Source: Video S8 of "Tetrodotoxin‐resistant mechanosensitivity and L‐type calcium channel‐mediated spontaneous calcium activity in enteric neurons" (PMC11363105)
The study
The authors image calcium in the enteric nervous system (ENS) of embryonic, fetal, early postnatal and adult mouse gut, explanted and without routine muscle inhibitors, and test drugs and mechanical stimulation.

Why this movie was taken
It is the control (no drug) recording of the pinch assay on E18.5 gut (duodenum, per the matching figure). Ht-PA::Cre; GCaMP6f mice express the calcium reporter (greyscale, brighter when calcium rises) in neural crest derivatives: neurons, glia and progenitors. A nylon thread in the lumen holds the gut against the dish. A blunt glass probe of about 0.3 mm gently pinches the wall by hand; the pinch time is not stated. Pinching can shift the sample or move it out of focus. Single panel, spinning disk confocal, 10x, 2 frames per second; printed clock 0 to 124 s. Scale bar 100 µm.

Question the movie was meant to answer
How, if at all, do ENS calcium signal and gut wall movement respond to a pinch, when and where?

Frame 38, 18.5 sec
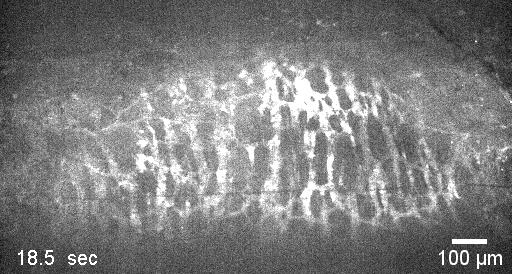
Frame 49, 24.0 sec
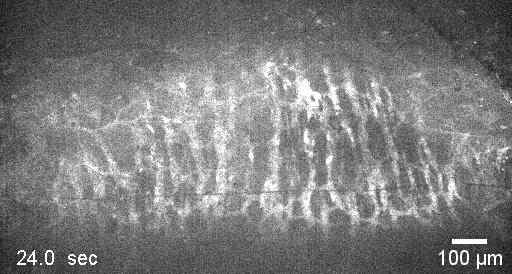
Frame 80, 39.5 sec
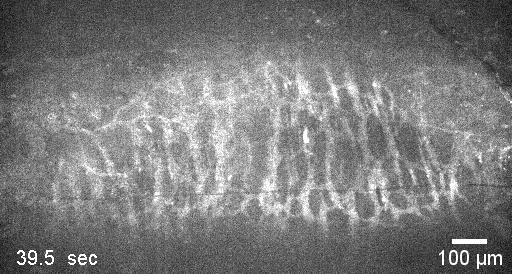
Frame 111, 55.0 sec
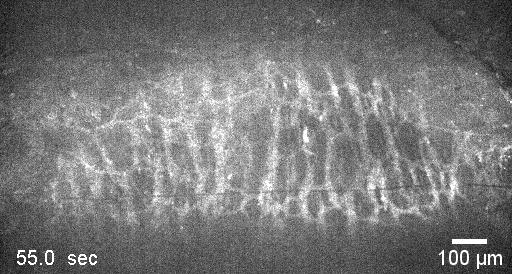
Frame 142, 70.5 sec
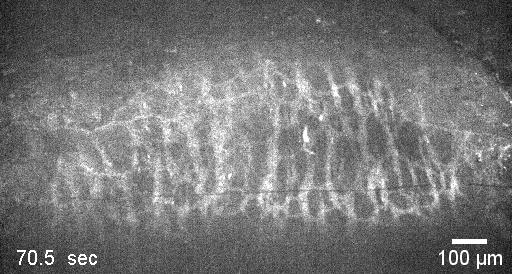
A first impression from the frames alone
Calcium returns to rest while the wall stays displaced and partly shortened. Seen: after the pinch the mesh stays about 100 µm from its starting place and remains shortened, yet nearly all ganglia are back to a dim level by about 39.5 s. Inference: the network may signal the change in shape rather than the held shape, through channel inactivation, adaptation or calcium clearance. Known: most mechanosensitive neurons in adult mouse gut fire only briefly when deformed (PMC3388088). The persisting displacement may be mostly rotation with little strain, and the probe may have left early.

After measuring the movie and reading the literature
Calcium flash fades while gut stays shifted, shortened
In one pinch of one fetal mouse gut, the nerve network flashed with calcium and had mostly dimmed by 20 to 30 seconds, while the tissue stayed shifted by about 0.1 mm and slightly shortened; the shortening developed after the flash began, so the movie does not show a held poke that the nerves stop sensing.

What the interpretation needs, a held load with a recorded release and a slow ramp of equal size, does not exist in these movies. The finding therefore stands as a description of one pinch in one gut.

The description is sound. Tracking up to 232 patches of mesh, against a null of at most 0.1% strain, the network is displaced by about 140 µm when first trackable and still by about 105 µm at two minutes. Most of it is a common shift, perhaps the gut rolling under its thread. The central region also stays about 5% shorter along the gut, across three patch sizes, with the same sequence seen from a late reference. The left edge largely relaxes and the right is extended, so this is regional. Pooled calcium, followed in tissue coordinates, peaks at 12.5 s, is half gone by 18.5 s and at 10% by 29.5 s. Clipping makes the true half-time shorter. Relative to quiet mesh it settles at 1.09, not 1.00: a changed baseline after the shift, or a small lasting rise, cannot be told apart. Ganglia were not counted singly.

The order of events weakens the proposed meaning. When calcium first rises the central wall is slightly stretched (+3%). Shortening develops over the next 10-15 s and is maximal when calcium is mostly gone. The residual shortening is thus not the applied deformation being held. Muscle contraction, which the paper reports alongside calcium, or settling against the thread could cause it; neither was tested. Defocus lasts two frames, and in 2 of 4 drug preparations a probe-like ring or shadow vanishes within 2-3 s. Probably the stimulus had ended, and a transient that ends after its stimulus needs no adaptation.

Other preparations are mixed. All four in S10 stay somewhat shifted, but calcium returns fully in only one, 2-APB; TTX and GdCl3 return most of the way, and bright patches persist in TTX and nicardipine. In TTX and 2-APB transverse shortening relaxes with calcium, as the first reader's refutation would have it; in GdCl3 it grows as calcium falls. Peak calcium and local axial strain are barely related.

The paper plots this calcium trace (Figure 4d), calls the response transient, and concedes displacement and uncontrolled strain. Adult mouse enteric neurons are known to encode dynamic rather than sustained deformation (PMC3388088). What is left is a modest fetal example that cannot separate a brief stimulus, calcium clearance and adaptation.

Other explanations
1. Adaptation or inactivation during held deformation (first reader's reading): about 10%. For: calcium falls at near-maximal residual shortening; adult mouse neurons encode dynamic deformation (PMC3388088). Against: no evidence that the load was held; strain had the opposite sign at onset and was still changing until about 20 s, through the calcium half-decay. Bright patches persisting about a minute in 2 of 4 S10 preparations also speak against a purely change-driven signal, though injury is possible there.
2. Calcium tracks a strain component that relaxes: about 10%. For: in TTX, transverse shortening fades -19.8 to -0.1% alongside calcium; in 2-APB -4.9 to -1.4%, the first reader's own refuting condition, met in 2 preparations. Against: in GdCl3 it grows to -7.5% as calcium falls and here stays near -2%.
3. Bleaching or defocus as the cause of dimming: about 2%. Non-responding mesh loses 8-10% between 14 s and 80-124 s, far slower and smaller.
4. Remainder (about 8%): mixed causes or a small sustained response hidden in the offset.
Separate caveat on size: the absolute strain may be biased by projection of a rolled, curved tube (about 15%); the sign change at nearly constant shift and the reversed reference argue against it explaining all.

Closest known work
Nearest: PMC3388088 (opened, passages): adult mouse ileum and colon neurons spike during dynamic, not sustained, ganglion deformation, and this is not desensitisation. Same idea; differs in adult tissue, voltage imaging, timed stimulus, about 1 s responses. Left as new here: only a description, in one fetal gut, of a calcium transient ending while regional axial shortening persists. PMC11363105 (opened; source): same movie, calcium transient plotted, lasting strain not. PMC4602087 (opened, passages): review; compression gives mainly rapidly adapting, stretch slowly adapting firing. PMC9991307 (opened, abstract): adult colon distension raises calcium in over 85% of myenteric neurons; no time course under held distension given. PMC4630284, PMC4569744, PMC8206791: search openings only, not opened. Six searches found no fetal ENS calcium time course under held strain; the search covers titles and abstracts only.

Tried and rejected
Rigid shift alone: rejected, strain above a 0.1% null. Tracking bias from saturation: three patch sizes and a late reference agree. Spatial link between peak calcium and axial strain: weak, r 0.01 to -0.20. Right edge: it was the most extended region at onset (+5 to +7%) yet hardly lit up by eye, which does not fit a simple stretch code. Inflation movie as held-strain test: matching failed (scores 0.36-0.54, no agreement). S9 whole-frame brightness: rejected, background steps look like outside light. Circular contraction from transverse strain in this movie: not used, as the mesh appears to have rolled. Ganglion-by-ganglion recovery count: not run, call limit reached.

